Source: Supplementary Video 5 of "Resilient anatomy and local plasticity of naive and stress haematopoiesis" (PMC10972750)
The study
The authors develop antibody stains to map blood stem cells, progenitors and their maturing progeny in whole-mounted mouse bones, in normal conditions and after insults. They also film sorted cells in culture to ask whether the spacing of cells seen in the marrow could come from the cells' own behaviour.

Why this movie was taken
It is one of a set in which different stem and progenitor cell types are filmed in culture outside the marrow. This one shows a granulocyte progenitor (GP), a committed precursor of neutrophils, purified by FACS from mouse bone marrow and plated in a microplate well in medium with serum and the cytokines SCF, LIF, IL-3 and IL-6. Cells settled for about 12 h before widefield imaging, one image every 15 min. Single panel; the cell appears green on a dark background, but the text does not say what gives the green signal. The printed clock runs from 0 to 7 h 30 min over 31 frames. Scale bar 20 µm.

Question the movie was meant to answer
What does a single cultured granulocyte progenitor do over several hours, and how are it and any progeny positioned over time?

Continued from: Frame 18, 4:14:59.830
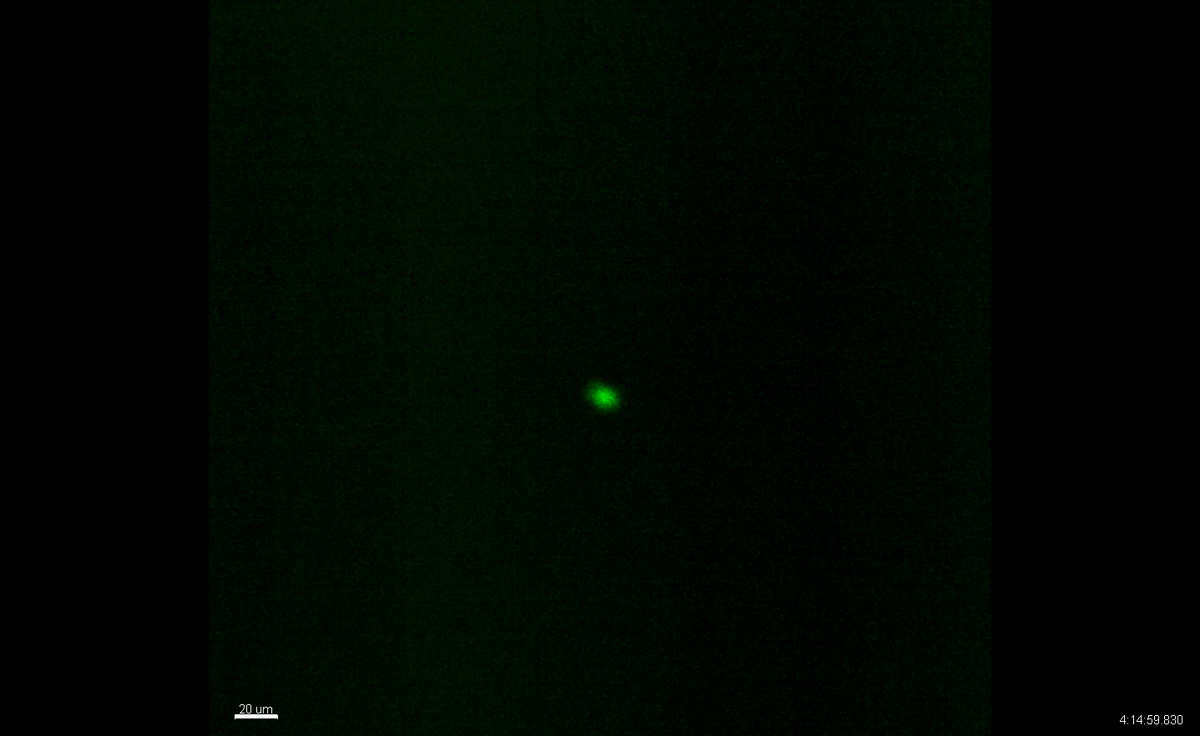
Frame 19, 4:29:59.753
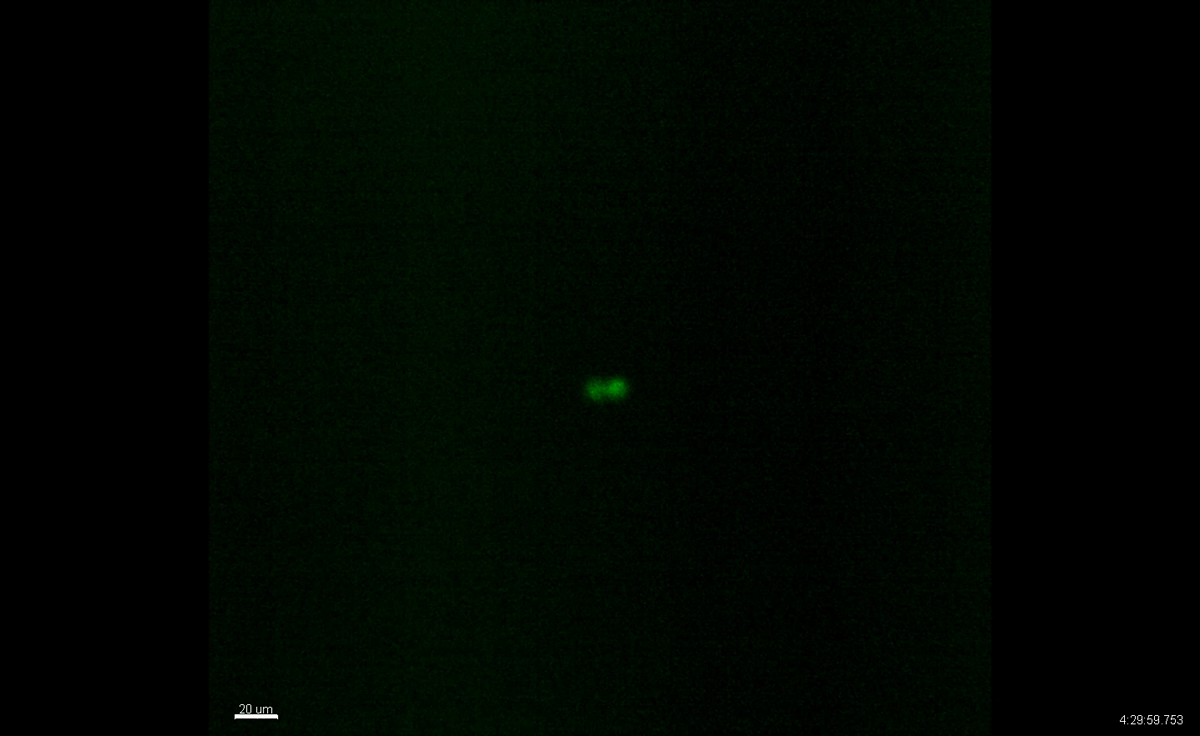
The two daughters have opened out again as a touching pair, at least 4 h 15 min after two lobes first appeared, so the compact body was a passing arrangement. The lobes and waist are back, with centres about 9–10 µm apart and the pair again roughly 21 µm long. Their return argues against furrow regression, and a fresh division is unlikely so soon and with only two lobes visible.

The bright peak fades as the lobes separate, as expected if one daughter had lain partly over its sister and then rolled off; a focus change may add to the dimming. The long axis has turned by about 30° and the pair's centre has shifted nearly 4 µm. The dimmer lobe reappears 1–2 µm from where the pivot cell lay before the packing, so it is probably the same anchored daughter and its sister did most of the moving, although the merged frame prevents certainty.

This also weakens my first reading slightly: an already divided, stacked pair could have opened at the start too, although the smaller, rounder starting body still favours division. Either way, the contact survives repeated rearrangement, fitting flexible adhesion.

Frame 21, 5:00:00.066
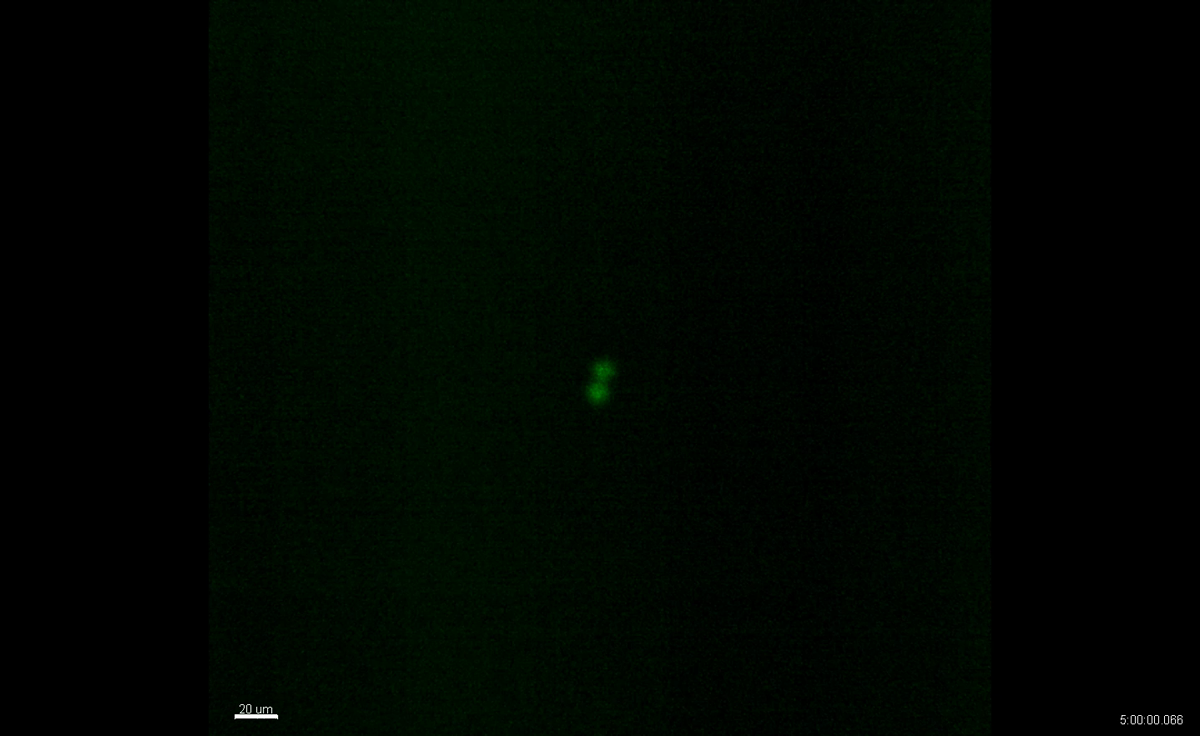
The two daughters still hold together at least 4 h 45 min after two lobes first appeared, although they now seem to touch over a narrower area. They turn only about 10° in the first 15 min, then roughly 60° in the next, as one daughter swings about 10–11 µm around a sister that moves about 1 µm. This assumes the shorter path; a larger turn in the other direction would require both cells to move far.

A near-stationary pivot again suggests uneven grip on the well, with cortical activity or fluid motion moving the looser cell. The pivot lies within about 2 µm of where it lay an hour ago, so it is probably the same daughter. Both daughters look rounder and the waist is sharper than at the start of this half hour, with centres about 10–11 µm apart, so a permanently broad adhesive face is unlikely. A small sticky patch or flexible tether fits better.

The pivot cell is now the brighter one, probably because the daughters' heights or thicknesses changed. Brightness alone therefore cannot identify them, but position still can. Neither shows a crawling shape.

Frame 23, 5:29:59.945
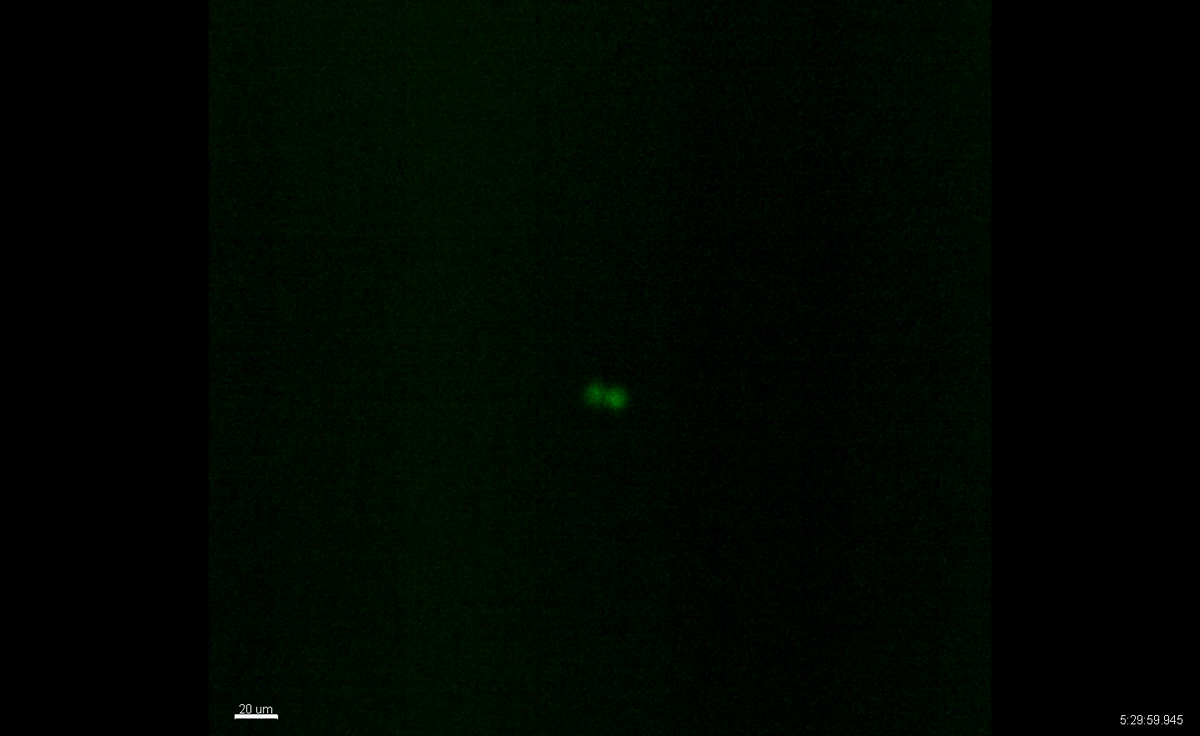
The two daughters swing through roughly a right angle and stay joined, at least 5 h 15 min after two lobes first appeared. They hardly move for the first 15 min, then make the largest turn so far in the next. The simplest reading is that one daughter stays within about 1 µm while its sister travels about 15 µm around it. This requires the brighter cell to become the dimmer one; if brightness marks identity, the pair turned about as far the other way and both cells moved roughly 10 µm. The first reading is favoured because the stationary lobe sits where the pivot cell has lain for hours, within 1–2 µm, whereas an exchange would need the second cell to stop exactly on that spot. With a 15 min gap, however, the route itself is unseen.

Their centres stay about 10 µm apart and the waist is about as narrow as before, so the mobile daughter travelled around its sister without a lasting change in their contact. Quiet spells broken by abrupt turns suggest intermittent cortical activity or medium disturbance acting on a persistent, flexible adhesion. Neither daughter leaves its sibling.

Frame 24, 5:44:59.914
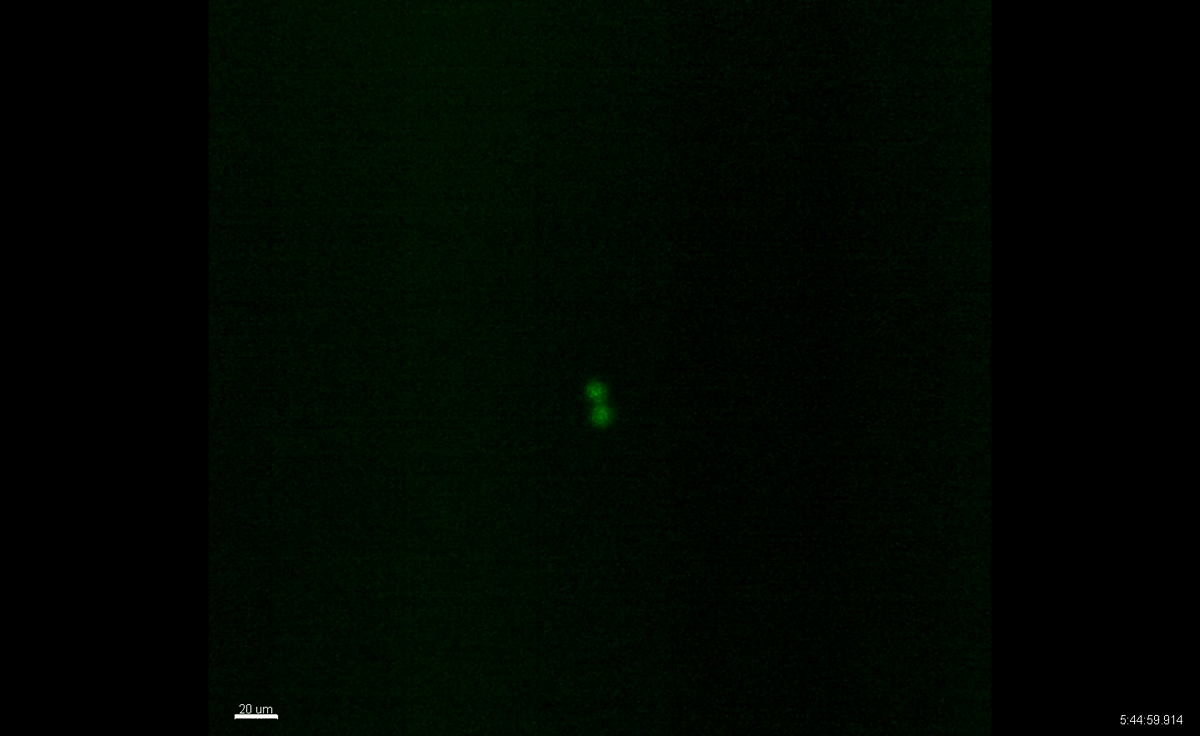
The daughters keep rearranging without parting, at least 5 h 30 min after two lobes first appeared. One stays within about 1 µm while its sister swings roughly 10 µm further around it, in the same direction as the last swing if it took the shorter path, turning the axis by about 65°. Over half an hour the mobile daughter has thus gone more than 150° around its sibling. This supports a firmer grip on the well by the pivot cell, since flow or stage drift acting on both equally would have moved it too.

The daughters also open out to about 11 µm between centres, with a narrower neck than before. The pivot cell seems to taper slightly toward its sister, as if a small adhesive patch or tether were being pulled, probably by the looser cell's movement, though overlapping blur could mimic this. The sibling link stretches or peels back but still holds, and neither daughter shows a sustained crawling shape.

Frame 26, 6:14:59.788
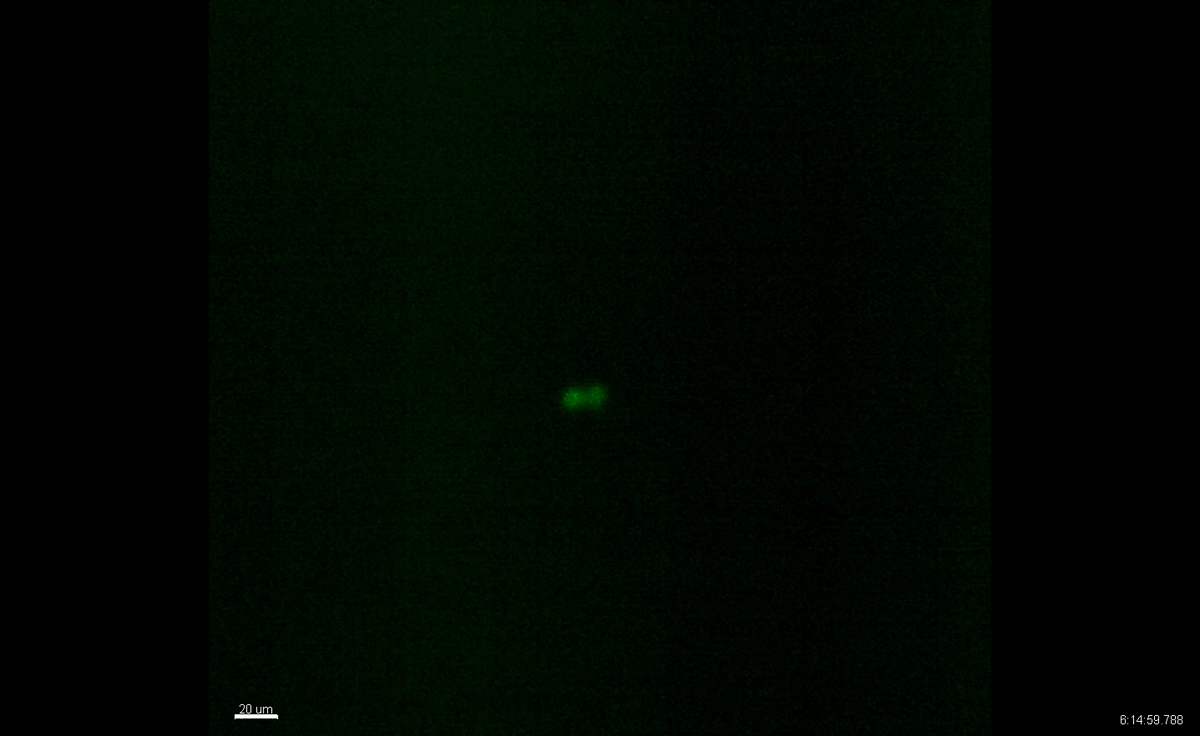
The mobile daughter makes another right-angle swing in the same direction and the pair remains together, at least 6 h after two lobes first appeared, so the narrow neck seen last time did not lead to separation. They barely turn for the first 15 min as their centres draw in slightly, to about 10 µm; almost the whole swing comes in the next 15 min.

In the simplest reading, the daughter that tapered toward its sister moves only about 2 µm while that sister travels some 14 µm around it. Here the travelling cell stays the brighter one, so brightness and least movement agree, though an opposite turn with both cells moving 8–10 µm remains possible. A firmer grip on the well by the pivot cell is therefore still favoured. Taking the shorter paths, the last three swings add up to about 250° one way around it, which could reflect a local medium swirl or a persistent bias in the looser cell's own activity, or chance in so few swings.

Both daughters end dimmer with a shallower waist, as if they had flattened and widened their contact, although defocus could do the same. A patch of adhesion that narrows and broadens again fits this better than a progressively thinning bridge, and neither cell crawls away.

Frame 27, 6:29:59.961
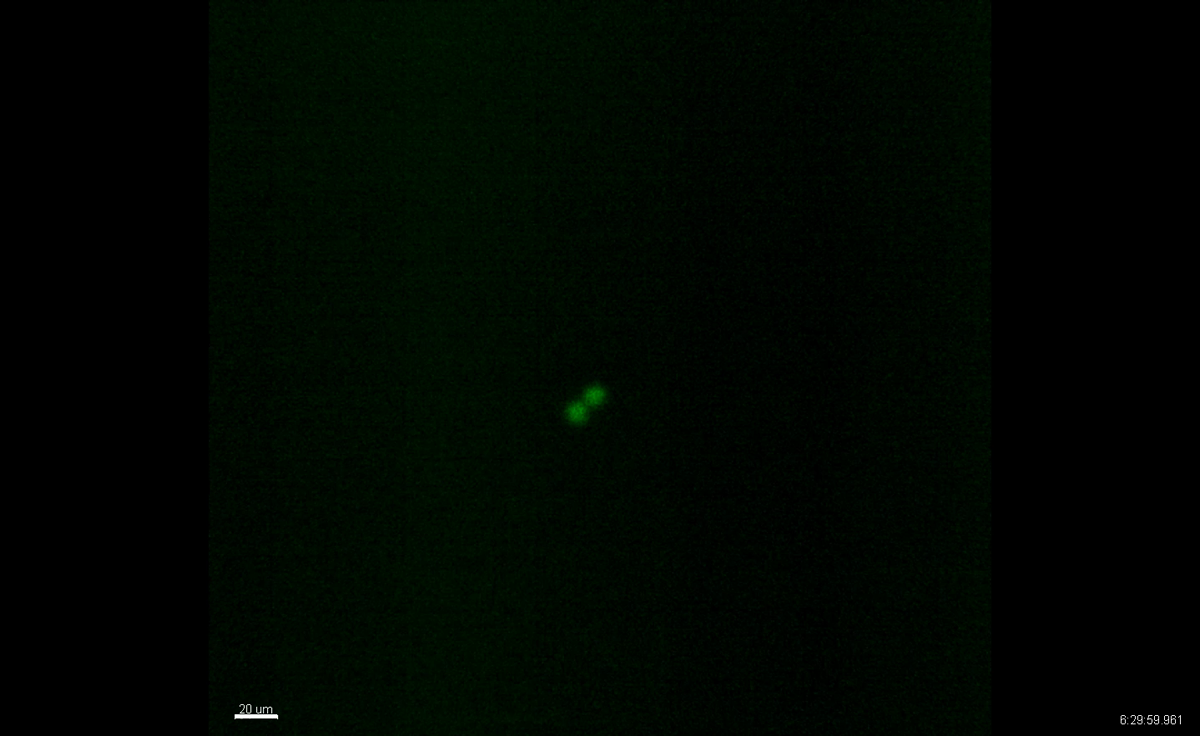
The daughters narrow their contact again but stay paired, at least 6 h 15 min after two lobes first appeared. The wide, shallow waist has become a sharp cleft between two rounder cells, with their centres about 11 µm apart, little more than before. They have therefore changed shape at the junction almost without moving apart, as expected if each rounds up and its adhesive face shrinks to a small patch. Both also brighten, which fits thicker cells, though a focus change could sharpen and brighten them together.

The mobile daughter now swings back, turning the pair by 35–40° against its recent direction, so it is not circling steadily. The likely pivot cell moves less than 1 µm while its sister moves 6–7 µm, assuming the shorter path. The two are almost equally bright, but the pivot lies within 2 µm of where it has stayed for hours, so the same daughter has probably been the pivot throughout, supporting its firmer grip on the well. The looser daughter has still not crawled away. Surrounding tissue is not needed to keep this pair together so far; adhesion, weak motility or a lasting midbody could each do so.

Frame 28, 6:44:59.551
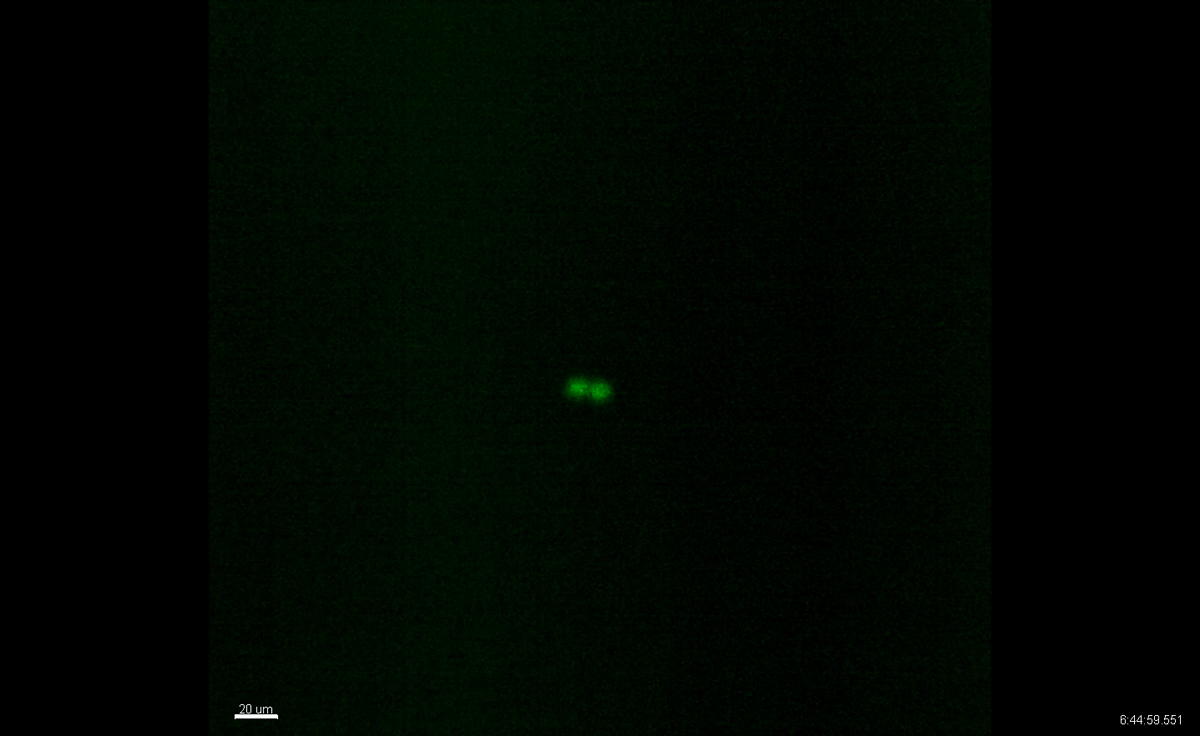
The daughters swing around each other again and stay joined, at least 6 h 30 min after two lobes first appeared. By the shorter path, the axis turns about 50° in 15 min, back the other way: one daughter travels roughly 11 µm while its sister shifts about 3 µm. The sister appears to be the same likely pivot as before, but it moves more this time, so its grip on the well may be slipping, or the pair may have drifted slightly; it still ends close to its long-held place. The two are almost equally bright, so brightness does not confirm which is which.

The sharp cleft has become slightly shallower, with a faint dark line still dividing the cells, and their centres are about 10 µm apart. Both cells brighten by about a fifth, so defocus does not easily explain the change; a modest widening of the contact, or one cell tilting slightly against the other, fits better. Neither daughter crawls away.

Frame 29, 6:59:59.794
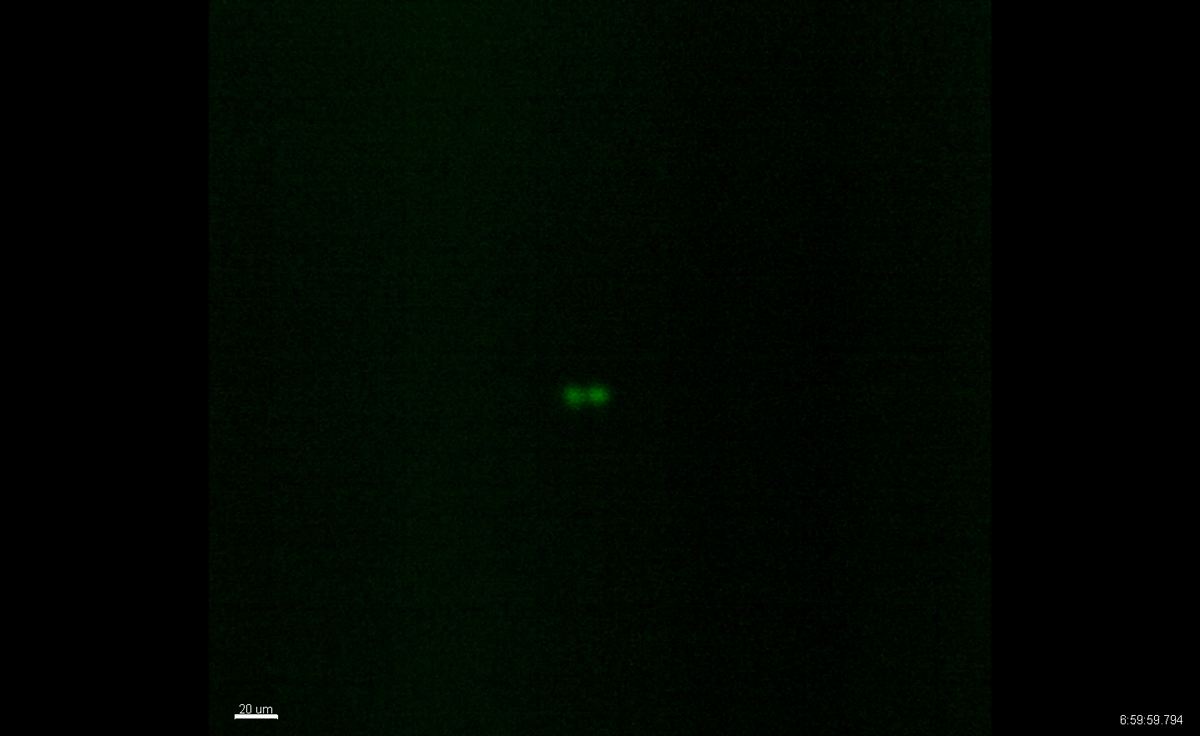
The daughters pause their swinging and shift as a pair, still joined at least 6 h 45 min after two lobes first appeared. Their axis turns only about 10°, while their common centre moves roughly 3 µm; one daughter travels about 4 µm and the other about 2 µm in broadly the same direction. Neither serves as a fixed pivot this time. If one does grip the well more firmly, that grip may have slipped, but stage or medium drift would also carry both together, so this is weak evidence of migration. The usual pivot cell still lies within about 2 µm of its long-held place.

Their centres are about 11 µm apart and the cleft between them is about as deep as before, so the contact has not visibly changed. Both daughters dim by roughly a quarter to a third. They may have flattened, but a shared focus shift is at least as likely. Neither daughter shows a crawling shape or signs of another division.

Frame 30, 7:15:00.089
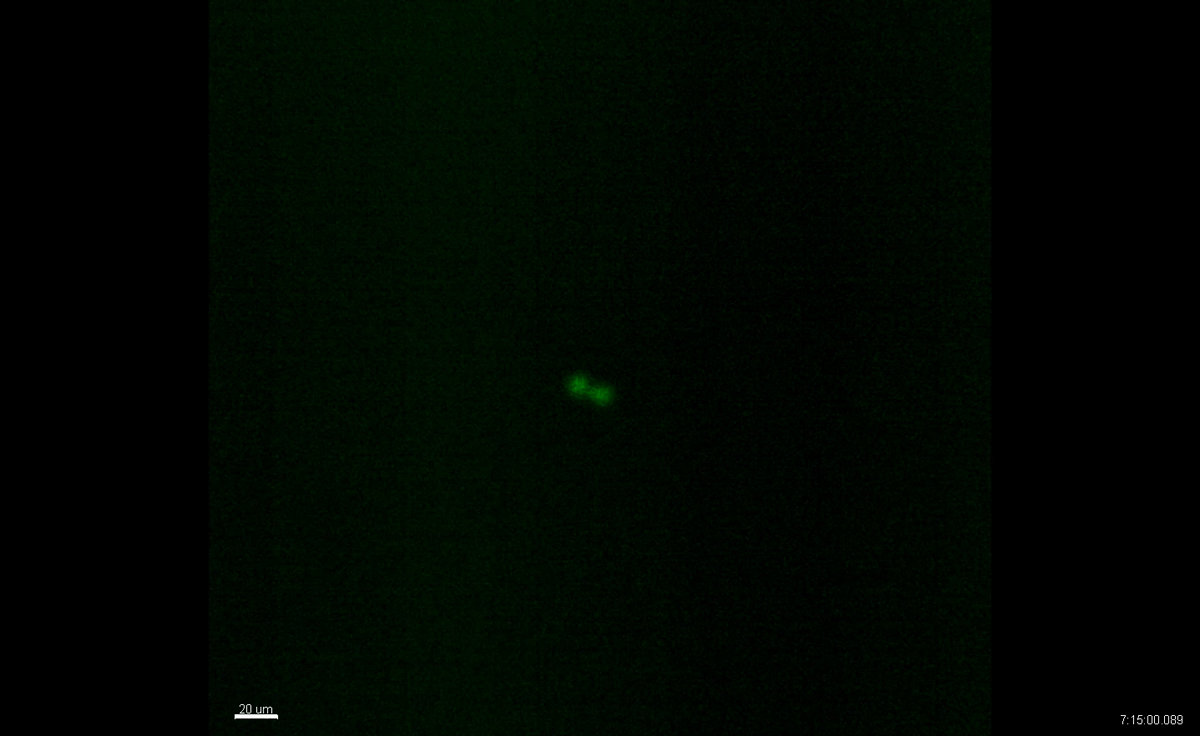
The daughters return to swinging around their contact after the pause and remain paired, at least 7 h after two lobes first appeared. One travels about 5 µm while its sister moves 2 µm or less, turning the axis by roughly 25°. That is a modest turn for this pair, but it brings back the lopsided motion missing last time, so it again favours uneven grip on the well over shared drift. The less mobile cell lies only about 2 µm from the place held for hours by the pivot, so it is probably the same daughter.

Their centres remain about 11 µm apart. The lobes look rounder and seem joined by a slender neck, but the junction is no narrower or dimmer than 15 min ago and the cells' brightness is nearly unchanged, so there is no good evidence that the contact is being drawn out. The daughters move around a contact of steady size, and neither crawls away.

